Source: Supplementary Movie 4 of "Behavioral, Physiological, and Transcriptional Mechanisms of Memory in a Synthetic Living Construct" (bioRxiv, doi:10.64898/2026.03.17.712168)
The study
The authors make basal Xenobots, roughly spherical living constructs that form from pieces of Xenopus laevis embryonic ectoderm (animal caps) cut out at stage 9, with no sculpting, scaffold or genetic editing. They study how these constructs move and test what brief exposure to chemical stimuli does to them.

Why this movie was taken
It is part of the basic description of the cilia carried by multiciliated cells on the Xenobot surface, with no chemical stimulus. A mature day-7 Xenobot was stained with a fluorescent membrane dye that labels cilia (green); the main text and methods name the dye FluoVolt, the movie's caption says BeRST. The dye marks membrane and is used here to show the position of cilia. Single panel, close-up, Leica Stellaris 8 confocal in resonance-scanner mode, one frame about every 70 ms; the printed clock runs from 0 to 10.422 s. Some file frames are repeats. Scale bar 5 µm. The imaging is qualitative: the authors say it is too slow to quantify beating parameters.

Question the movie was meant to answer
What do the cilia on an unstimulated Xenobot do over about 10 s?

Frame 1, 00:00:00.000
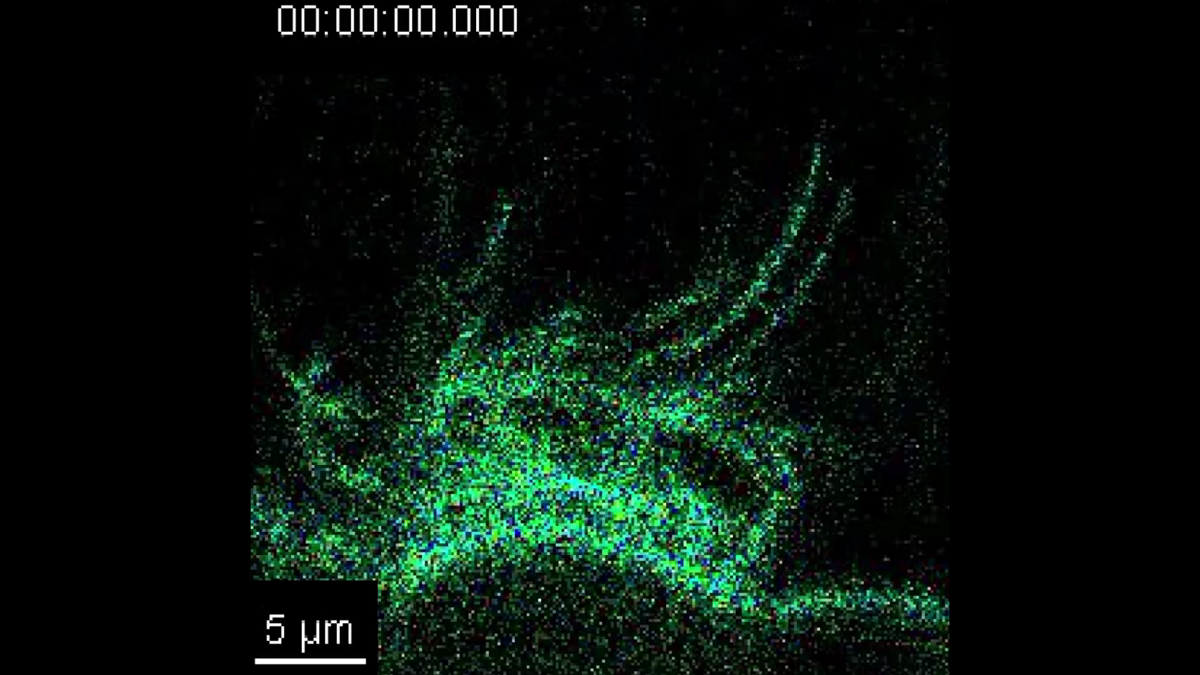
A multiciliated cell bulges from the Xenobot's surface, its dye-labelled apical membrane forming a dome about 15 µm wide over dark, largely unstained cytoplasm. Dozens of cilia probably crowd this surface: their membranes merge into a dense mat just above the dome, while a few stand clear, the longest visible for at least 13 µm. The thin, bare membrane continuing to one side probably belongs to a non-ciliated neighbour, and another tuft at the opposite edge may belong to a second ciliated cell.

In Xenopus epidermis, each motile cilium grows from a basal body docked under the apical membrane. Dynein motors, fuelled by ATP, slide its microtubule doublets and bend it in a fast power stroke and a slower recovery stroke. Aligned cilia drive fluid over the embryo; on a free construct, the same force can propel the body. The movie asks what this tuft does over 10 s without a stimulus.

At time zero two long cilia lie nearly parallel, curved the same way, which suggests shared orientation or neighbouring beat phases. A single frame cannot show whether they are beating. Known beats of roughly 10–30 Hz would be undersampled at 70 ms per frame, and fast cilia could blur or break up during the scan.

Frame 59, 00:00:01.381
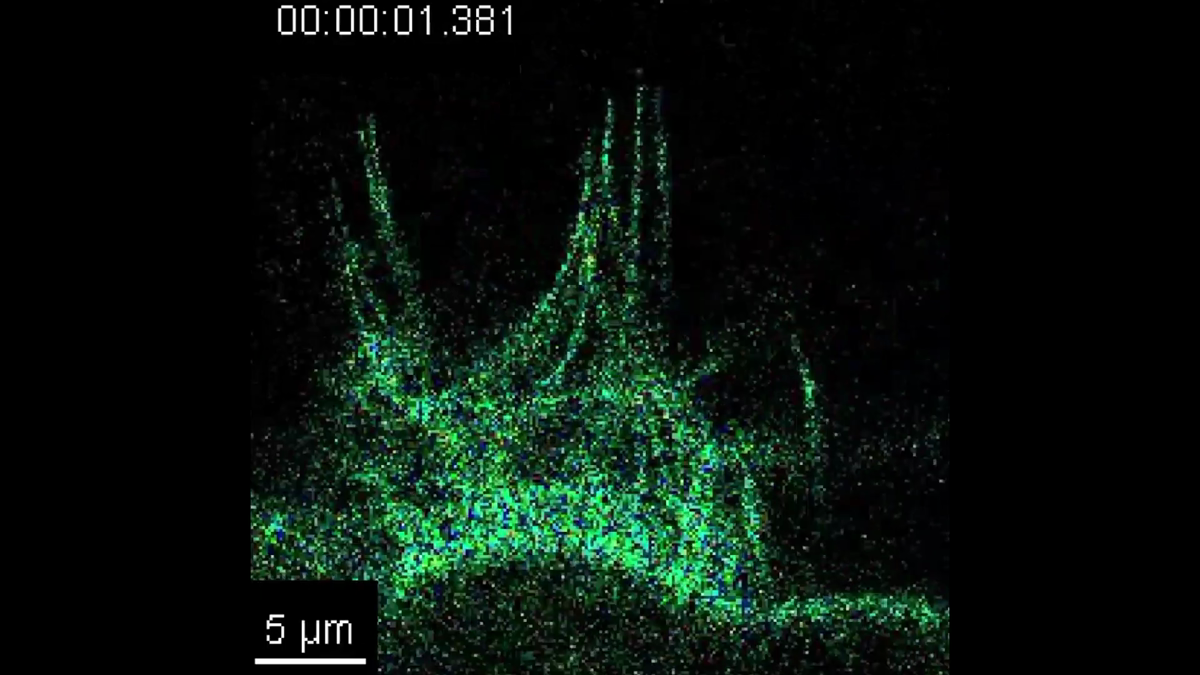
The cilia are beating: over 1.4 s the tuft rearranges repeatedly while the dome of apical membrane and the neighbouring bare membrane stay in place, so the movement belongs to the cilia and not to a drifting or contracting cell. The two long cilia that leaned together over one flank are no longer in that pose. A cluster of at least four now stands nearly upright above the dome, while others lean outward on the opposite flank. These differing bends fit dynein-driven beating better than passive bending in a uniform flow, though one scan may last long enough to mix several moments of a beat.

Neighbouring cilia again share curvature, which suggests local coordination, perhaps through the fluid between them, but does not establish a metachronal wave. The mat probably includes strongly bent cilia in recovery as well as ciliary bases. Tips now reach about 21 µm above the dome's apex, so the earlier 13 µm was only a minimum. Individual cilia cannot be followed at this sampling, leaving frequency and stroke direction unknown.

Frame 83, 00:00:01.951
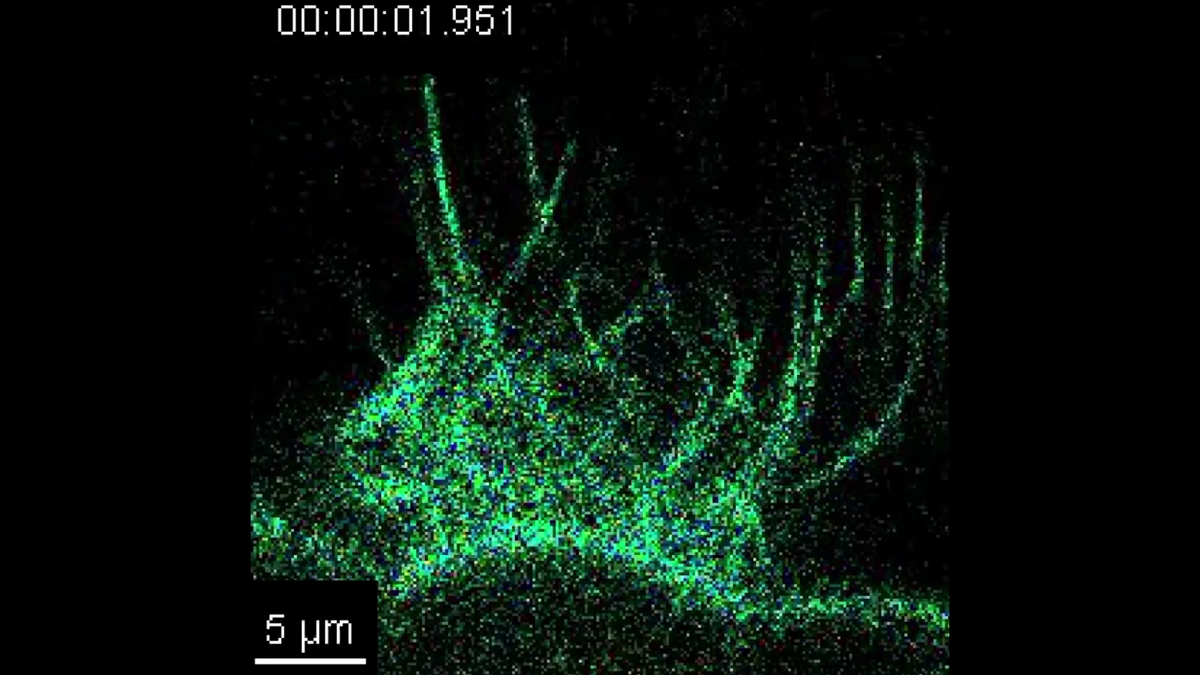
The tuft keeps beating without a visible pause, and its reach extends well past its own cell. Some cilia stretch low over the bare neighbour before others appear nearly upright there. By 1.951 s, a row of at least five stands up to about 8 µm beyond the dome's edge, so this cell probably stirs fluid over non-ciliated surface too. On the opposite flank, cilia bend outward and then turn sharply back upward. Localised dynein activity could produce such bends, as in a recovery stroke, but the stroke cannot be assigned here.

The dense layer above the dome thins and thickens between samples while the apical membrane holds its position, supporting the idea that much of it is moving, bent shafts. A scan lasting up to about 70 ms could span a whole beat, so the changing poses show motility but not metachronal order.

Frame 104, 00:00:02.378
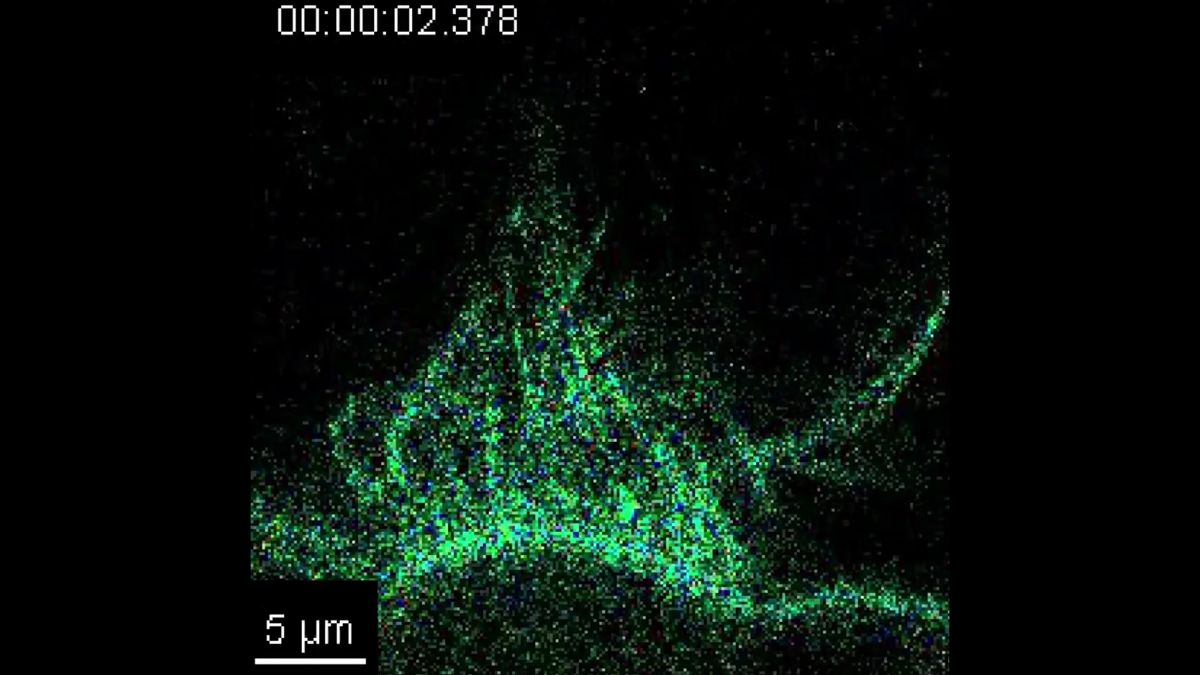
The tuft keeps beating, and its cilia now show both shapes needed to propel fluid. Early in the interval, long, nearly straight cilia stand above the dome. By 2.378 s, shafts on one flank bow outward and curl back within a few micrometres of the apical membrane, while others converge into a blurred peak over the centre. At this scale viscosity dominates, so a stroke that simply retraced itself would move almost no net fluid. In known ciliary beats, an extended power stroke followed by a bent recovery closer to the surface breaks that symmetry. This tuft probably does the same, though the order of poses cannot be resolved and movement during scanning may exaggerate some curves.

Over the bare neighbour, the upright row gives way to a bundle of at least two cilia that arc outward together and rise past the field's edge. Their matching curves again suggest local coordination. The mat opens enough to reveal separate curved shafts, strengthening the view that it consists largely of cilia.

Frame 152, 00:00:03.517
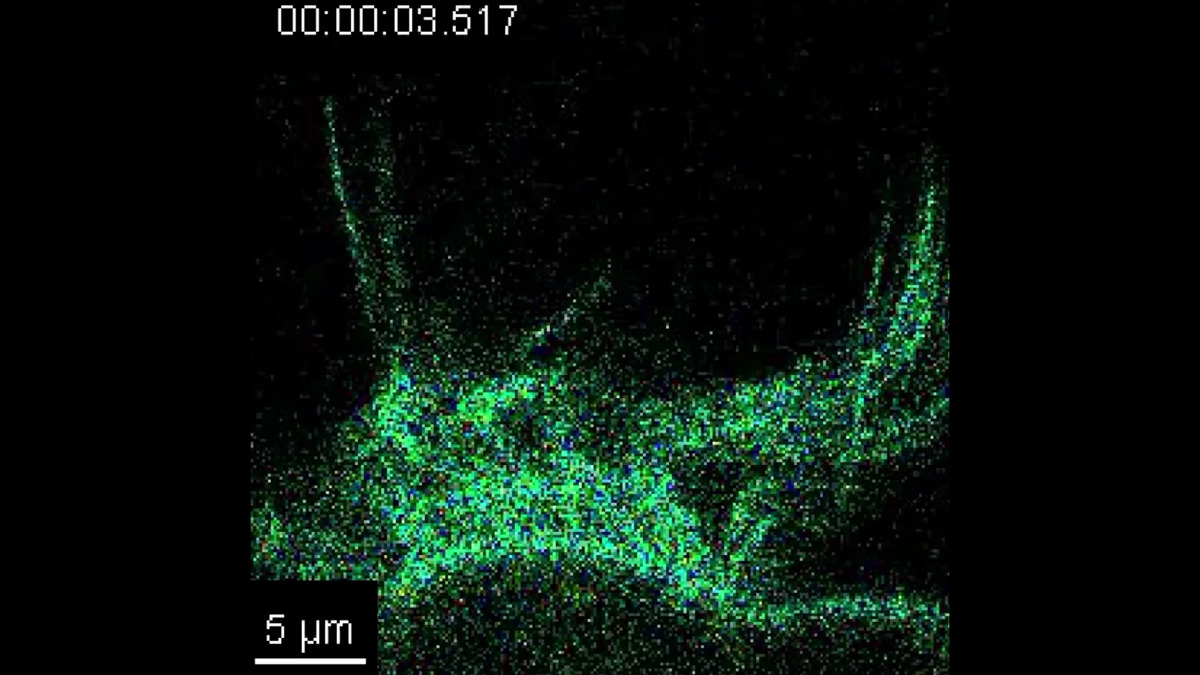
The tuft keeps beating, and groups of neighbouring cilia now take different poses across one cell. Central cilia rise together early and again near mid-interval, while at other moments, including 3.517 s, both flanks stand tall and the centre lies low. A phase gradient along the beat direction could produce this, as in the metachronal beating described for Xenopus epidermis (PMC9018822), but poses sampled every 70 ms cannot show a wave travelling, and some flank cilia may belong to another cell.

Over the bare neighbour, cilia stretch nearly flat at 3.160 s. By 3.517 s a thick bundle runs low outward from the dome, then at least three distal shafts turn sharply upward together. Such a shared bend fits similarly timed dynein activity in adjacent axonemes, probably aided by fluid coupling, though scan distortion may sharpen it.

The tallest tips again reach about 21 µm above the dome's apex, so this height recurs. The dome itself stays put.

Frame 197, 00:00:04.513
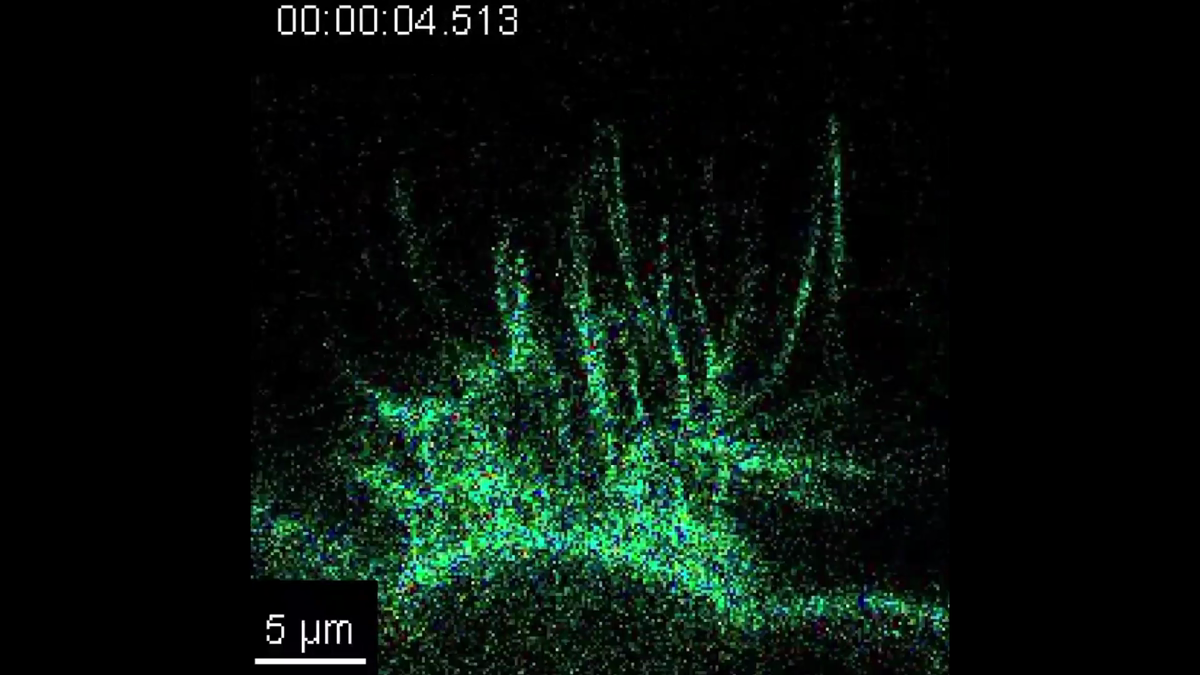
The tuft keeps beating, and its cilia move between folded and extended poses while their bases stay anchored. At 3.659 s most central shafts lie folded in a thick mat, with few standing above it. By 4.513 s at least six stand apart over the centre and bare-neighbour side, and the mat between them opens almost to the apical membrane. This is further evidence that the mat is mostly bent cilia.

The flanks stand over a low centre at 4.229 and 4.371 s, but at 3.873 s the centre and both flanks stand together. That weakens any simple centre–flank alternation. A changing phase pattern or undersampling could explain it.

The tallest tips again stop about 21 µm above the dome's apex, so this is probably close to full ciliary length. That is longer than the roughly 15 µm reached by regrown cilia in X. tropicalis embryos (PMC12019409). The dome still does not visibly deform. In other Xenopus multiciliated cells, rootlets and apical actin brace basal bodies against beating forces; the same anchorage probably works here.

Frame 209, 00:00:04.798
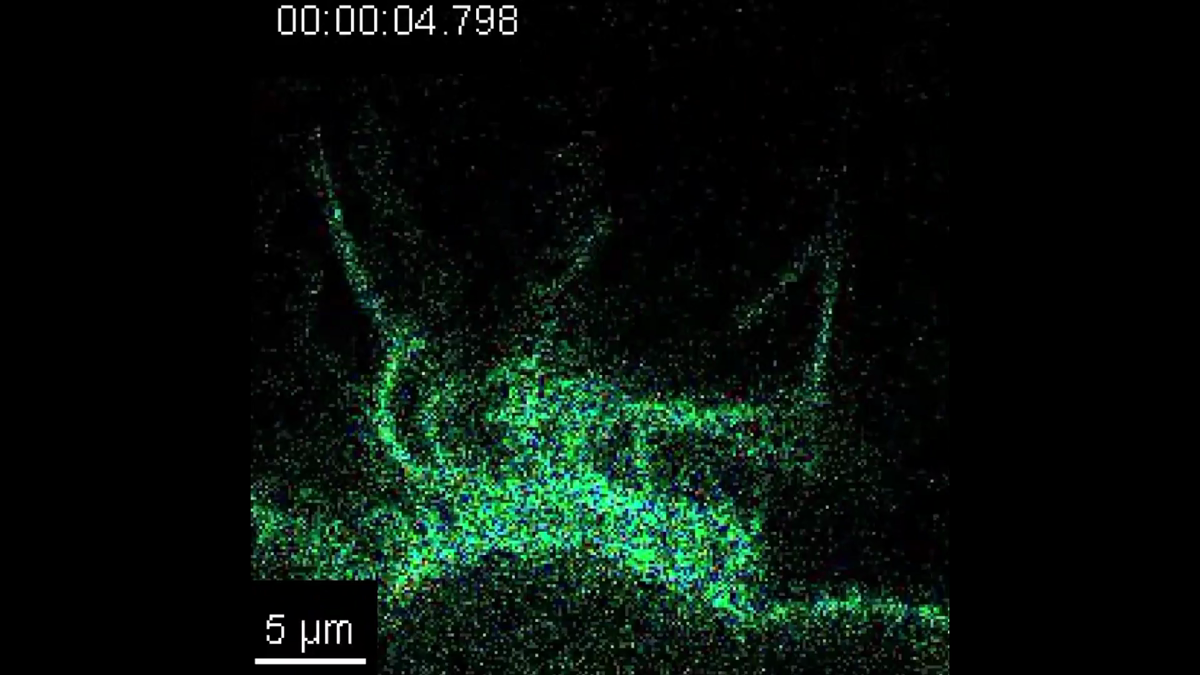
The tuft passes from mostly extended to mostly folded within about 0.3 s over the centre and the bare neighbour, while the flank away from that neighbour keeps tall shafts. At 4.585 s, tall shafts stand over the centre and well out over the bare neighbour. By 4.656 s central cilia lean together into a peak, and by 4.726 s most are folded into the mat. The sequence looks gradual, but if beat and sampling rates nearly match, whole beats could pass unseen between samples, so it does not time one stroke.

On the opposite flank a shaft still rises about 20 µm above the dome at both 4.726 and 4.798 s, so its cilia do not fold with the rest. Beside it, a cilium curls into a hook at 4.726 s. At 4.798 s a shaft there bows outward near its base, bends back, then rises outward again. Opposite bends along one axoneme would fit dyneins on opposing sides pulling at different levels, though overlapping cilia or scan distortion could mimic this. Over the bare neighbour, a bundle runs outward about 9 µm above the membrane, with upturned shafts beyond it, repeating the earlier shared bend.

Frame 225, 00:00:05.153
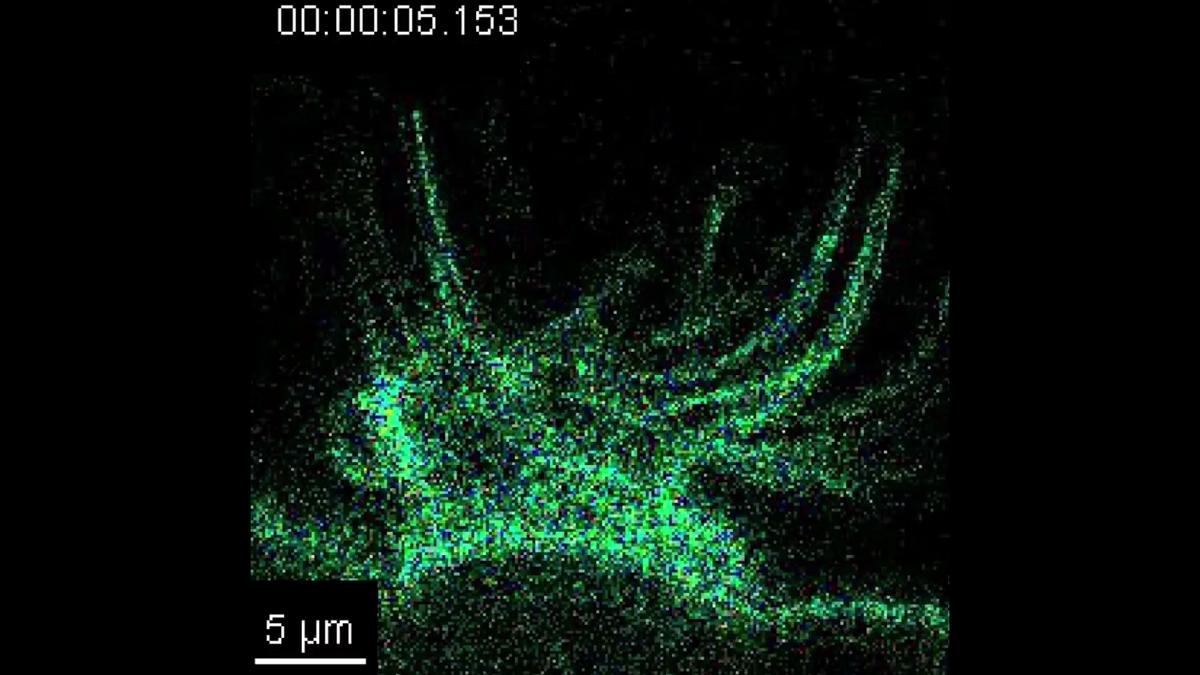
The tuft swings back from mostly folded to extended, ending with its clearest local coordination so far. At 4.868 s most cilia lie in layers close over the dome; by 5.083 s tall shafts rise from the centre and both flanks, and the mat opens into separate curved shafts above a thin apical membrane. Extended at 4.585 s, folded by 4.726 s and extended again by 5.083 s would imply a cycle of roughly 0.5 s, several times slower than known beats, so it is probably an undersampled faster rhythm.

By 5.153 s at least three cilia fan over the bare neighbour, running outward and then curving upward almost in parallel. Matched dynein timing, with viscous drag delaying the distal shafts, could produce this shape, but so could a recovery bend. Meanwhile, cilia bunch low on the opposite flank, so the cell's cilia still do not all share one pose.

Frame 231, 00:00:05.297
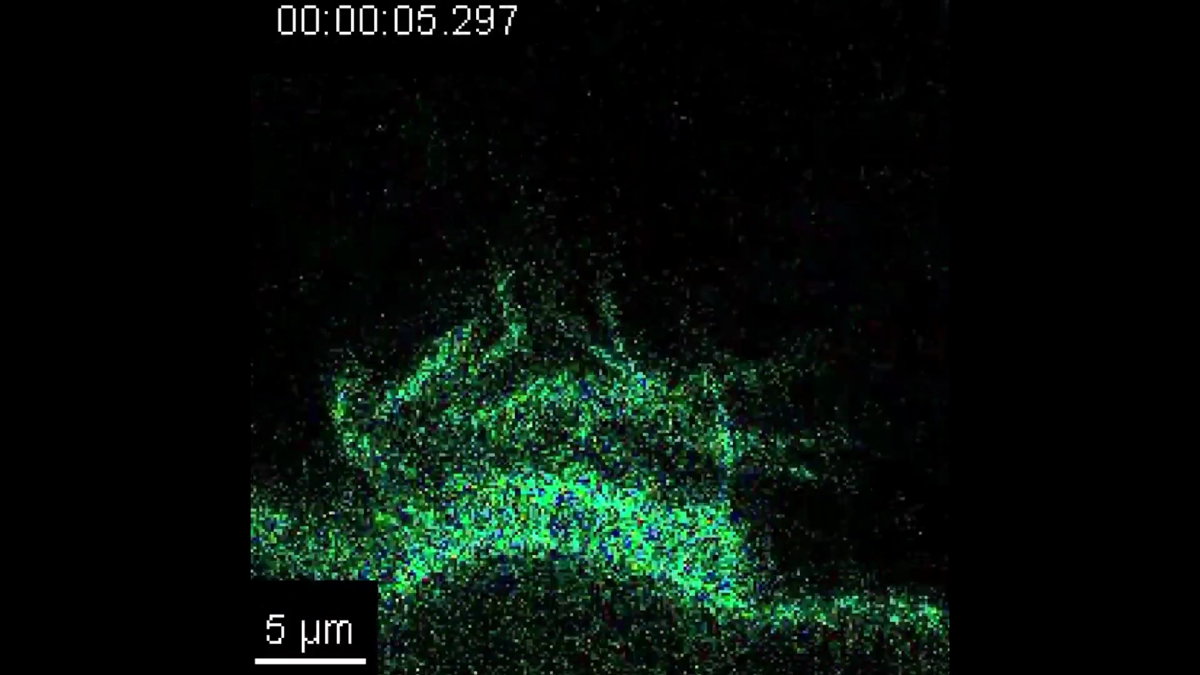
The tuft folds again within two samples, and on the way a bundle of cilia bends tightly. At 5.225 s a central shaft or bundle rises from the mat, turns through a C about 2 µm in radius, then runs nearly flat toward the bare neighbour. Such a sharp bend with a straighter distal part fits local dynein-driven sliding better than drag on a passive rod. In known recovery strokes, a bend forms near the base and travels tipward, but one sample cannot show that here.

By 5.297 s the long cilia over the neighbour and opposite flank are gone, and shafts arch over the dome, with clear tips only about 12 µm above the membrane. They have probably folded, though some may have swung out of the thin optical section. The folded pose recurs about 0.4 s after the deepest fold at 4.868 s, so the apparent cycle is near half a second, which is still probably an undersampled faster beat. The apical dome remains in place.

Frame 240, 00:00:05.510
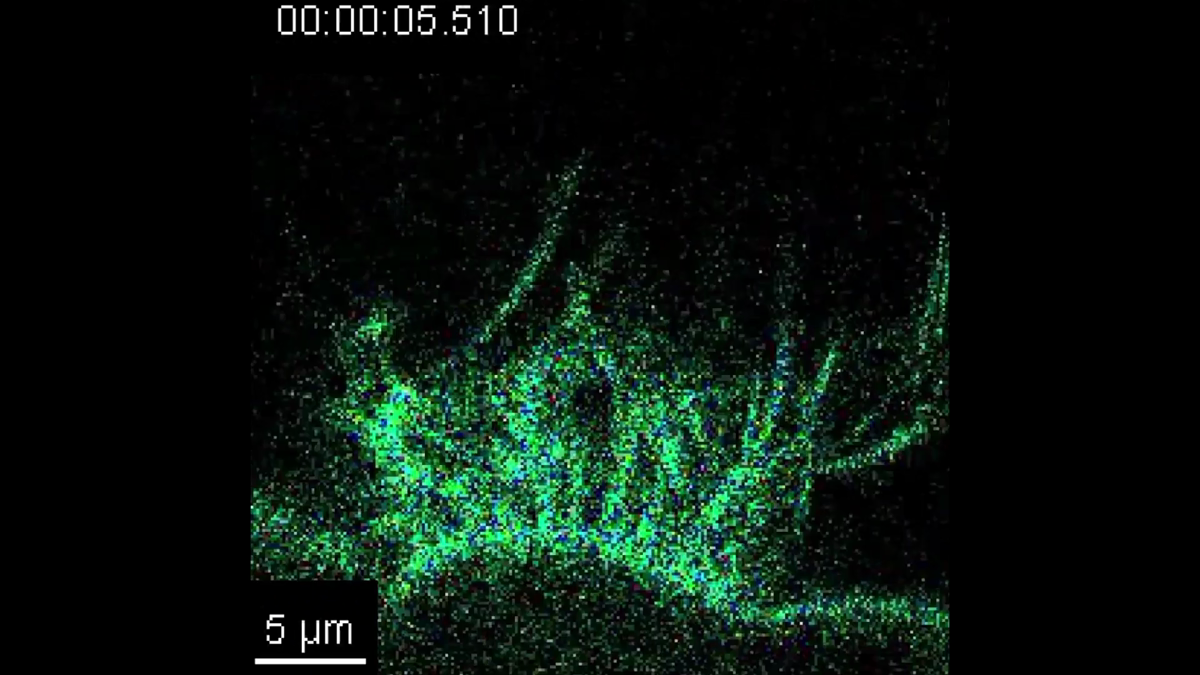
The cilia re-extend after the folded pose, but in a staggered way. By 5.368 s only two or three over the centre stand nearly straight, tips about 20–21 µm above the apical membrane, while their neighbours remain in the thick mat. By 5.439 s those are no longer visible, and a row of short upright shafts stands over the bare-neighbour flank, with one long straight shaft slanting outward beyond it. By 5.510 s the mat has opened into separate shafts rising from a thin apical membrane, and paired cilia over the neighbour run outward and turn up again.

This centre-to-flank order could come from a phase gradient along the tuft, as in metachronal waves, but undersampling can invent or reverse such an order. The extended pose returns about 0.43 s after 5.083 s, so the apparent cycle varies. Changing beat rate, drifting phase or coarse sampling could explain that. The cilia's tallest reach again fits a full length near 20 µm.

